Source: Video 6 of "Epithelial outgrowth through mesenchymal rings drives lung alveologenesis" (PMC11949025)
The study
The authors film living precision-cut lung slices from neonatal mice for days with scanned oblique-plane illumination (a single-objective light-sheet method), to follow the cells while alveoli form, and test how drugs acting on signalling pathways affect this.

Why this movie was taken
It is part of the Wnt experiment. Slices made at postnatal day 5 from Sftpc-CreERT2;mT/mG mice were cultured with CHIR-99021 (label CHIR; activates canonical Wnt signalling) or XAV-939 (label XAV; pan-Wnt inhibitor, via tankyrase). Green is membrane GFP in cells that expressed Sftpc (alveolar type 2 epithelial cells) when tamoxifen was given, in this study usually at days 3 and 4, and in their descendants. Other cells are not visible in green. Views are 3D renderings with a grid box. The file opens with CHIR and ends with XAV, apparently one after the other; whether other clips lie between is unsure. The clock (bottom right, h:min:s) reads about 1 h in the first frame and 40 h in the last, and probably restarts between clips. Scale bar 20 µm.

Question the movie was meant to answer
How do the position, shape and movement of the labelled epithelial cells behave over time when Wnt signalling is activated or inhibited?

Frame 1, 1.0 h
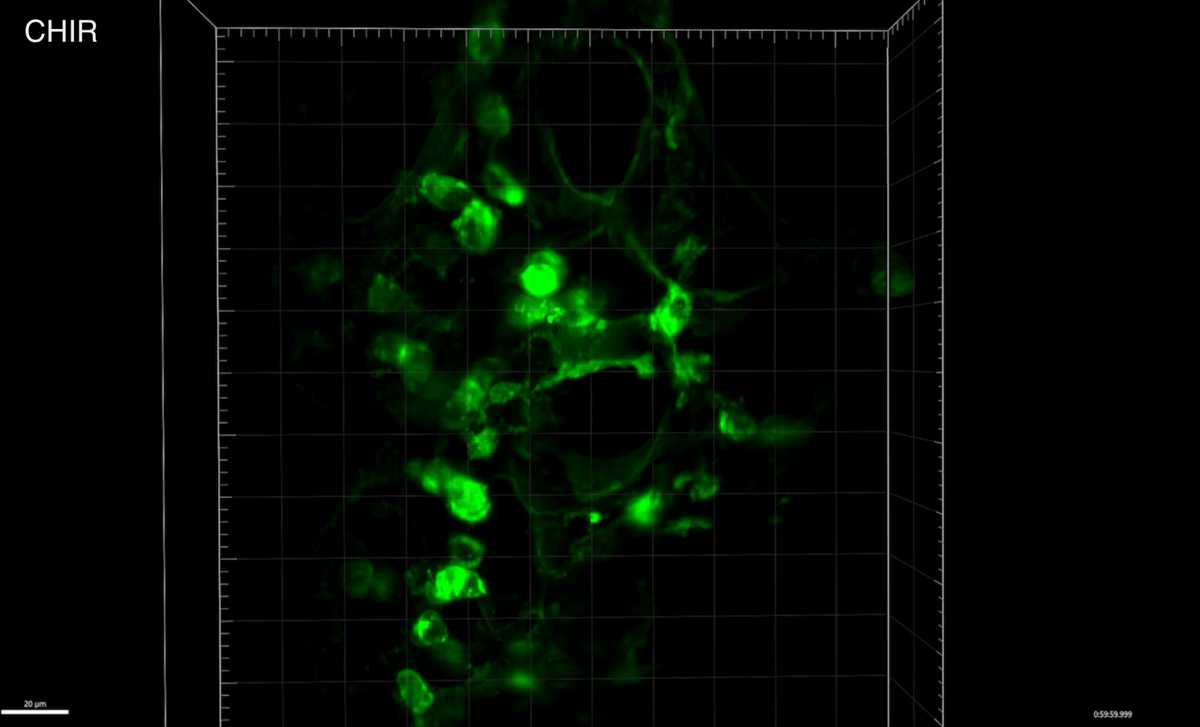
At postnatal day 5 the mouse lung is dividing its simple air sacs into alveoli, as ridges called septa grow inward from the walls. Alveolar type 2 (AT2) cells are compact and make surfactant; they also divide and can flatten into the thin type 1 (AT1) cells used for gas exchange. Fibroblasts, capillaries and matrix support and deform these walls, but they are unseen here, so the dark gaps include unlabelled tissue as well as air.

CHIR inhibits GSK3, which stabilises β-catenin and activates canonical Wnt targets. In other lung studies this signal favours AT2 identity and proliferation and restrains conversion to AT1. The film asks whether it also changes how the epithelial cells move and change shape.

At about 1 h the lineage is already mixed in shape. Many cells are rounded or cuboidal, roughly 10–15 µm across, single or in small clusters, as expected of AT2 cells. Others form faint, thin membrane sheets that curve around rounded spaces, including one beside a bright cell at a junction between walls. These sheets are probably AT1-like descendants that had flattened since tamoxifen, though no AT1 marker confirms it. So early in the recording, this is best read as a starting state, not a Wnt response.

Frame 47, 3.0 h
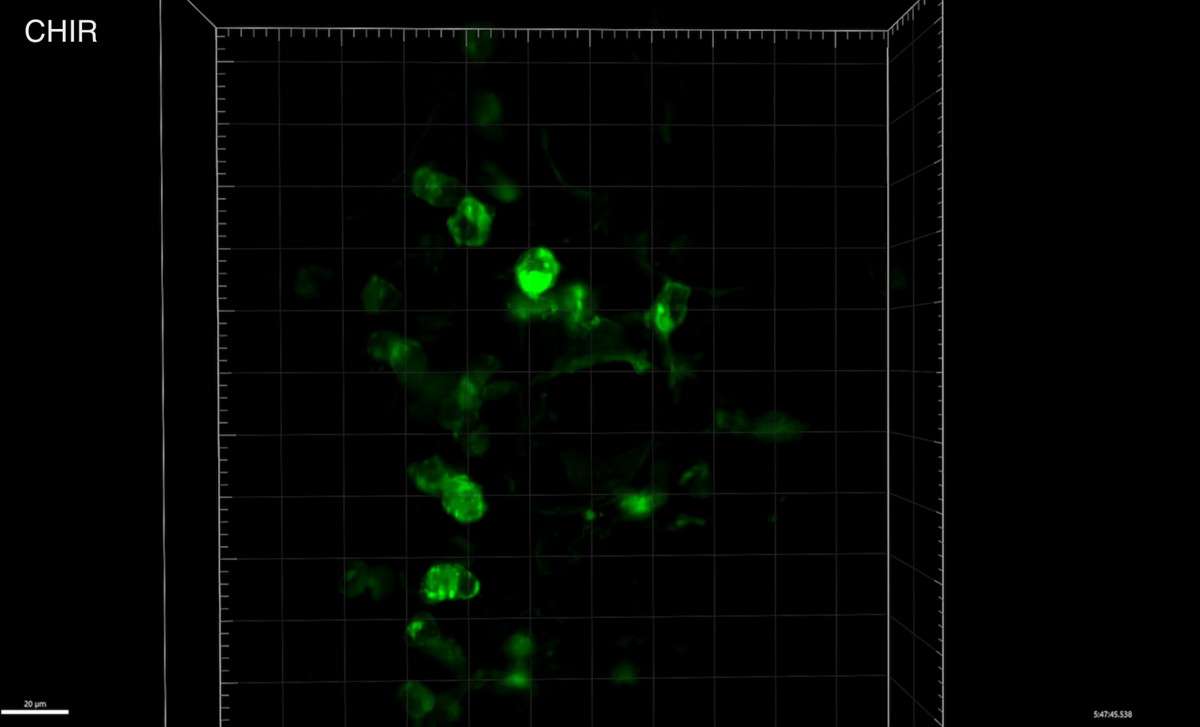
By the movie's clock nearly five hours have passed (now about 5.8 h), and the epithelium has remodelled little. Most rounded, AT2-like cells keep their neighbours and stay within a few micrometres of their starting places, so they are not migrating along the walls at this stage. Their surfaces are more active: the brightest cell rounds up into a fuller profile, while the cell at the wall junction shows a clearer, elongated outline. Shifting cortical actin and small changes in tension or orientation could explain this. No division is evident.

The thin sheets still curve around the central airspace where they can be seen, so their fading is not evidence that AT1-like cells are lost or revert to AT2. Nearly all cells dim together, most abruptly at the end, which suggests bleaching or reduced detection. One small ring-shaped cell fades earlier, possibly by leaving the sampled depth; its death cannot be established. Without a control, none of this can be assigned to Wnt activation.

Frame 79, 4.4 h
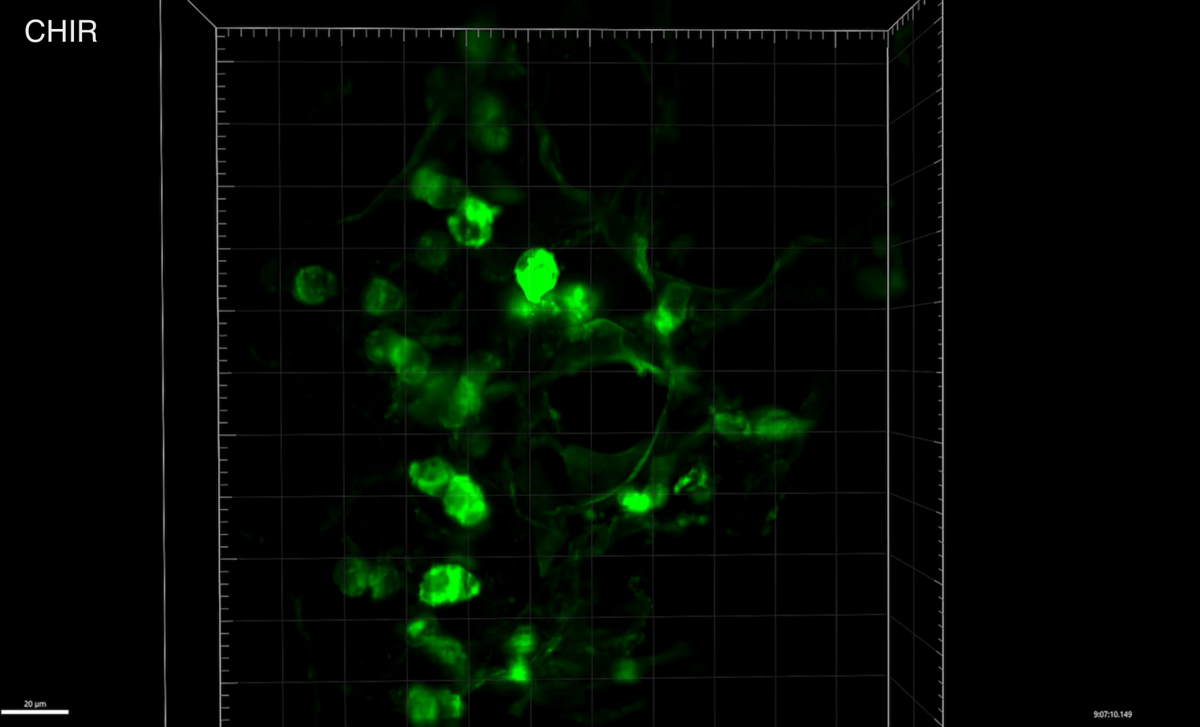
The alveolar epithelium mostly holds its layout over these 3.3 h by the clock (5.8 to 9.1 h): rounded, AT2-like cells keep their places and neighbours, with no sustained migration or clear division. What becomes easier to see is their setting. Thin, probably AT1-like sheets almost encircle an opening roughly 35 µm wide, with compact cells at its margins and wall junctions. The sheets were already partly visible and brighten along with nearly every cell, so this is not new flattening.

Local shape change continues. The wall-junction cell loses some of its sharp upper outline, and a small irregular cell beside the opening becomes more crumpled, through membrane ruffling, tilting or possibly damage. Cortical actomyosin and pull from unlabelled neighbours could drive this.

The shared recovery of signal weakens my earlier suggestion of bleaching and favours variable detection. An isolated cell at the group's outer edge, at first a dim blur, now shows a smooth membrane ring about 12 µm across, probably by coming into the sampled depth. The small ring-shaped cell that faded earlier is still missing, so its fate stays open. A Wnt effect still cannot be inferred.

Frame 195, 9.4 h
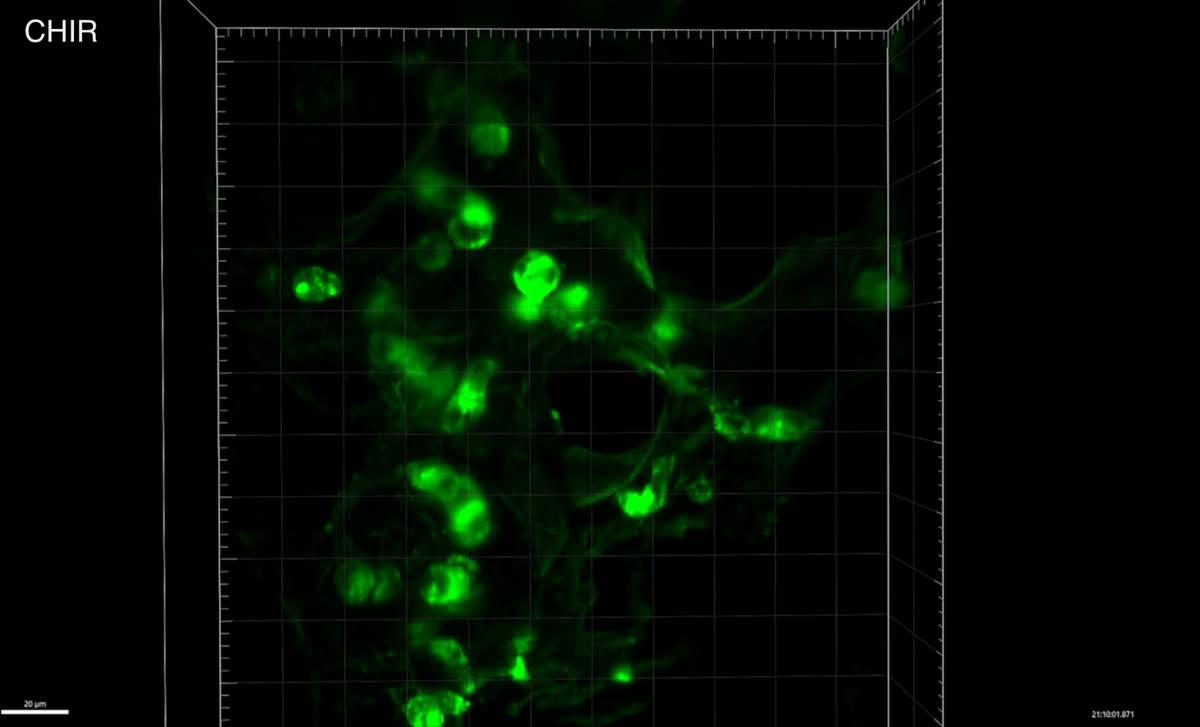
Over the next 12 h by the clock (9.1 to 21.2 h), the alveolar epithelium changes mainly by cells reshaping where they sit. Two touching AT2-like cells gradually lengthen, from about 28 to 31 µm end to end, and merge in outline into an arc along a faintly outlined rounded space, possibly another airspace. They may be spreading along its wall, or being bent by unlabelled neighbours. Either would be an early step at most, since they remain far thicker than AT1-like sheets. Beside the main opening, a bright cell gains an upright extension, faint at first, probably a protrusion or an adjoining sheet turning into view.

An isolated cell takes another course. From about 12.5 h its smooth membrane ring gains one bright patch on the side facing away from the other cells. The patch persists and enlarges, and further spots join it by about 21 h, yet the cell keeps its size, only lengthening slightly from about 13 to 15 µm. Membrane gathering at one pole, or internalised membrane, could explain this; with neither shrinkage nor fragmentation, cell death is not supported.

The main opening keeps its width, most cells keep their neighbours, and no clear division or long-range migration appears. In the last hour many cells sharpen or blur together, which suggests a change in the depth sampled, and CHIR's contribution still needs the comparison.

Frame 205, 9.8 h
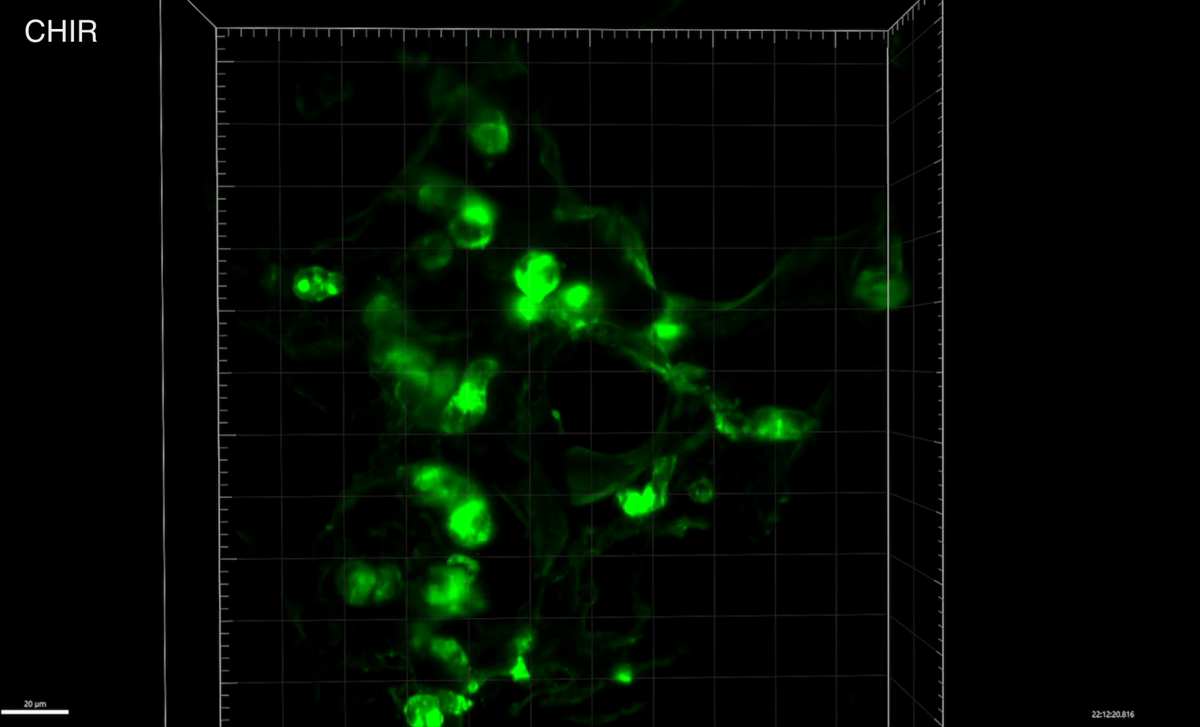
Over this hour by the clock (21.2 to 22.2 h), the alveolar epithelium is nearly stationary: AT2-like cells keep their neighbours, the sheet-lined opening keeps its width, and no cell clearly divides or migrates.

The main change is in the touching pair I described as merging into an arc. Its lower cell rounds up within the first quarter hour or so and stays round, so the two bodies are distinct again. This weakens my suggestion that they were starting to spread along the wall. In the same step the cell below them blurs and a small arched membrane profile beside it sharpens, so a slight change in the depth sampled is the likeliest cause; a change in cortical tension is possible but not needed.

The small irregular cell beside the opening loses its crumpled outer part, leaving a small, rounded ring, through tilting, depth or retraction of the ruffled membrane. The isolated, spotted cell keeps its size and outline, which gives no sign that it is dying. The upright extension also persists, so it was not momentary blur.

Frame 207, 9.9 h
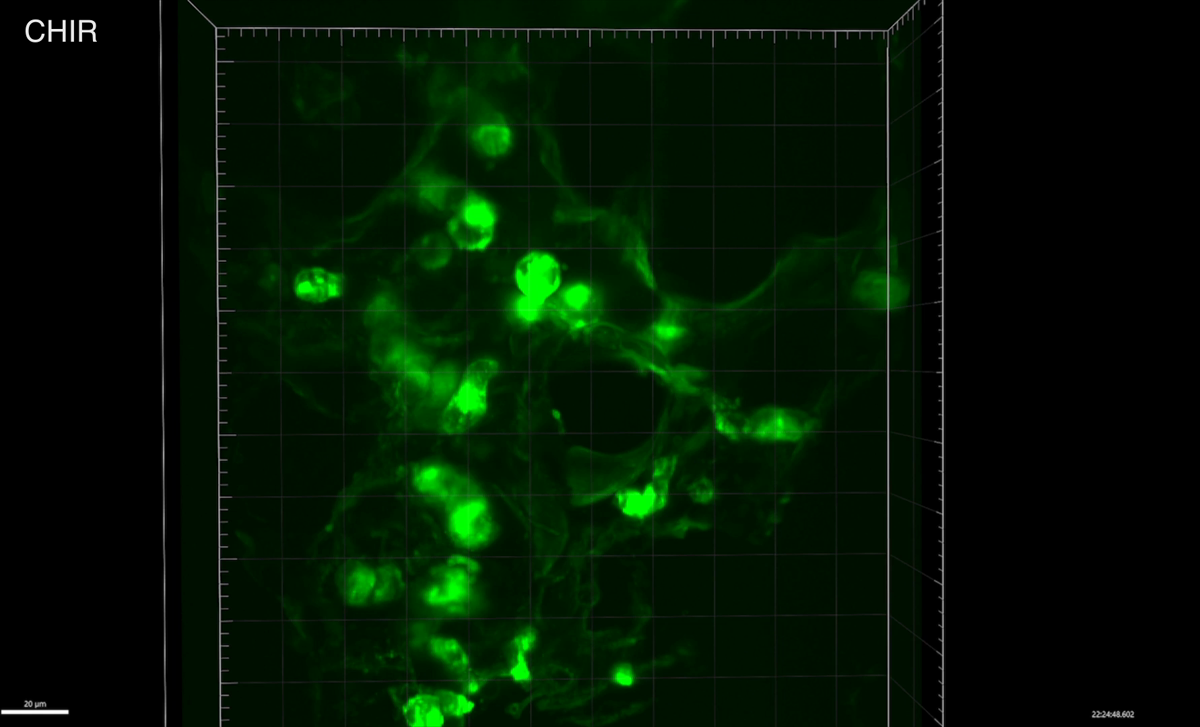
The alveolar epithelium holds its arrangement over these 12 minutes by the clock (22.2 to 22.4 h). AT2-like cells keep their neighbours, the sheet-lined opening keeps its width, and no cell divides or sets off along a wall. The touching pair also stays as two distinct bodies.

The isolated, spotted cell keeps its size, outline and main bright patch, which stays at the pole facing away from the other cells. Its spots look broader and blockier, but the whole field, including the empty background, brightens at the same moment, so this cannot be read as membrane rearranging. It does not settle whether the cell is healthy or dying.

For the same reason, the thin, probably AT1-like sheets look more continuous between the rounded cells without any new flattening or rise in GFP, and the change shows no Wnt response.

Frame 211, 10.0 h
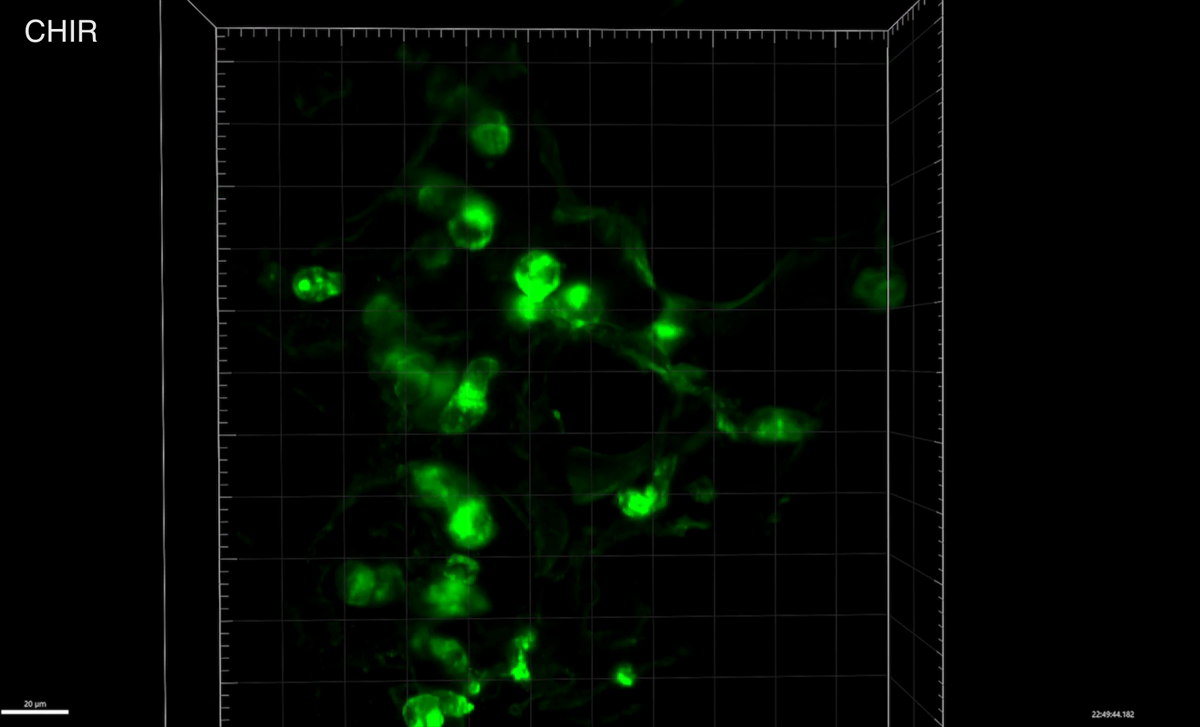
The alveolar epithelium again holds its layout over these 25 minutes by the clock (22.4 to 22.8 h): AT2-like cells keep their neighbours, the opening keeps its width, and no cell clearly divides or migrates. Whatever CHIR is doing to gene expression, it is not driving rapid cell movement here.

The isolated, spotted cell again shows smaller, separate spots around the same main patch, as it did before the field brightened. Its blockier look was therefore part of that brightening, not a burst of membrane movement. Just below the touching pair, the small arched membrane profile now looks like a closed ring. It sits where a small ring-shaped cell faded in the first hours, so it is probably that cell back in the sampled depth, rather than a new bleb or daughter cell.

The thin, probably AT1-like sheets fade together with the empty background, reversing the previous brightening, so this is detection or display rather than loss of flattened cells.

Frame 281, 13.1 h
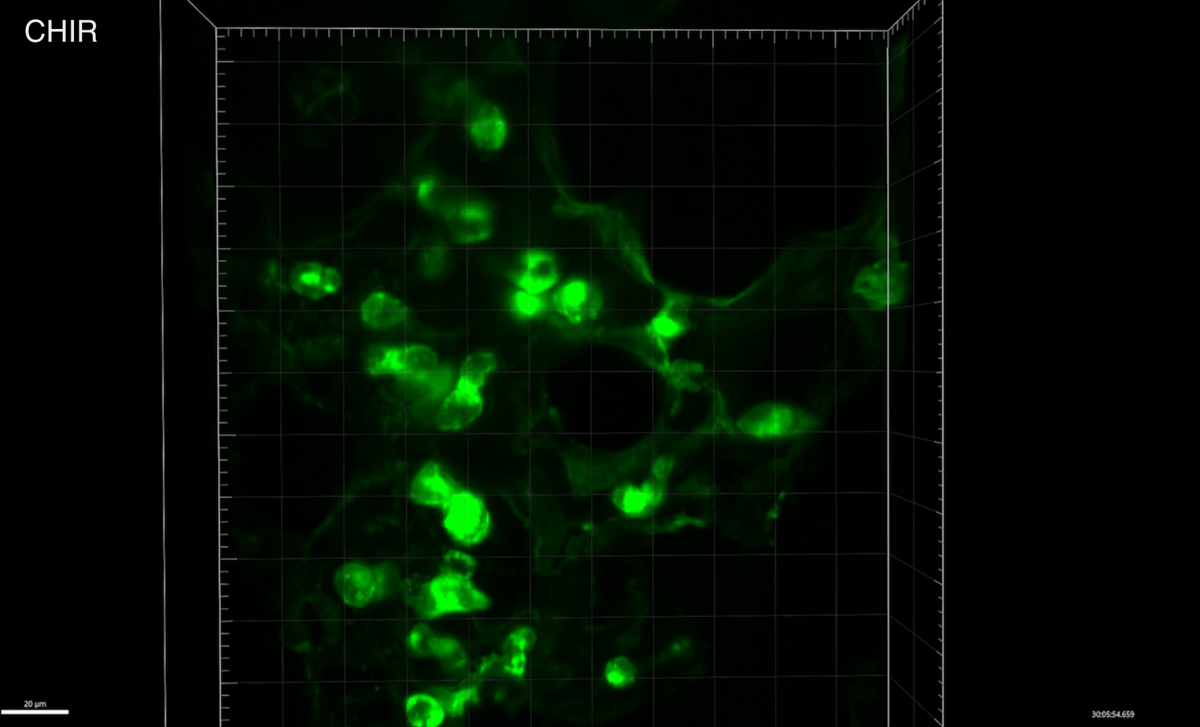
The alveolar epithelium keeps its architecture through another 7.3 h by the clock (22.8 to 30.1 h). AT2-like cells hold their neighbours and the opening stays about 35 µm wide. Most cells shift together by only 1–2 µm, as expected if the tissue moves slightly as a whole rather than the cells crawling. No clear division or flattening appears.

Most apparent change comes early, when some cells sharpen into membrane rings while others blur, so the slice probably shifted in depth. A rounded cell that emerges beside the blurred cluster is therefore not newly formed. This also makes depth a stronger explanation for the touching pair's earlier shape changes, though its upper cell now tapers toward its partner and may really be reshaping.

The isolated, spotted cell remains whole and unchanged in size, while its main bright patch lies closer to the cell's middle by the end, about 2.4 µm from the centre instead of 4 µm. That fits slow movement of one membrane-rich body within the cell, or slow rotation, and argues against rapid death. The junction cell remains connected to thin, probably AT1-like sheets. These look more continuous at the end, but the background brightens too, so new spreading under CHIR is not shown.

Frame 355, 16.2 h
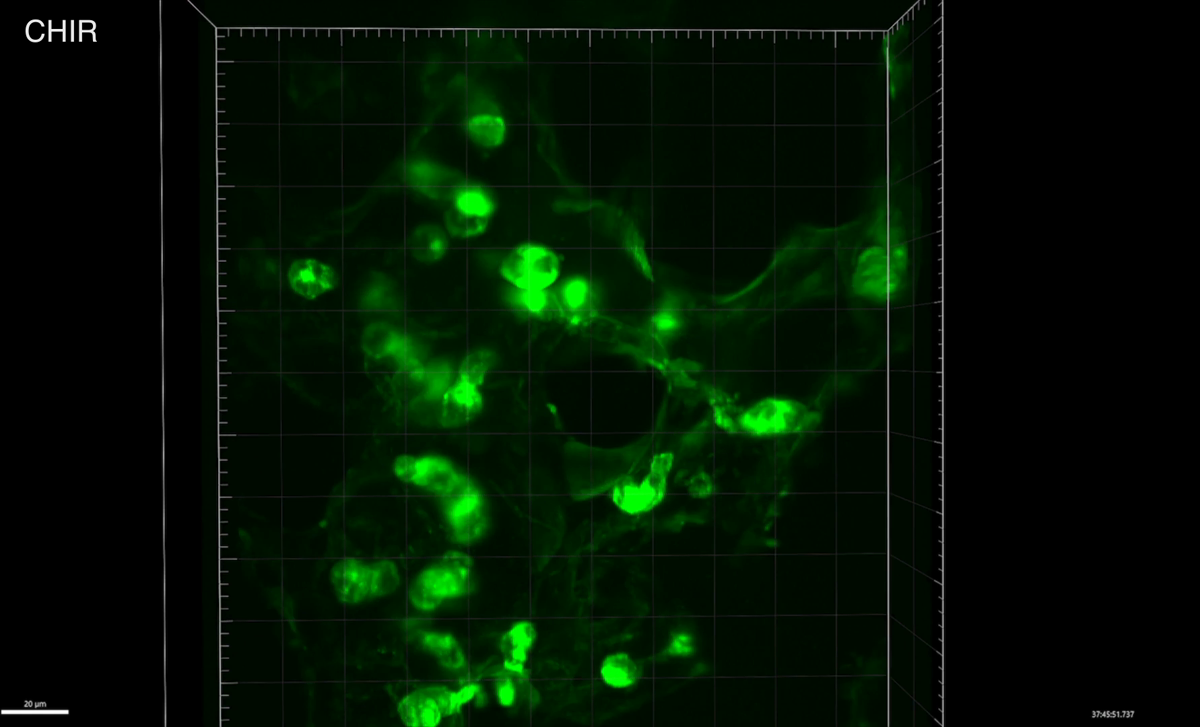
The alveolar epithelium stays nearly still for about the first five of these 7.7 h by the clock (30.1 to 37.8 h), with AT2-like cells holding their places and neighbours. From about 35.6 h, and over the next two hours, many cells change appearance together: the touching pair becomes an arc again, the cell below it loses its angular outline, and the wall-junction cell dims while others sharpen. The epithelium comes to resemble its state near 21 h more than that of the hours between, so the slice has probably returned to a depth sampled earlier. The small ring-shaped profile beside the opening is part of this: it is the small irregular cell last seen clearly near 22 h, back in view, not a newborn cell. An isolated rounded cell in the lower part of the field likewise widens from about 8 to 10 µm in a single step, as a sphere would if cut nearer its middle.

This corrects my earlier reading of the pair: its arc and two-body forms are probably largely different depths through the same cells, so spreading or tension changes need not be invoked. The isolated spotted cell again shows an intact, rounder membrane ring, with its bright patch now near the centre, further weakening the case for its death.

The opening remains about 35 µm wide. No clear division, sustained migration or new flattening appears under CHIR.

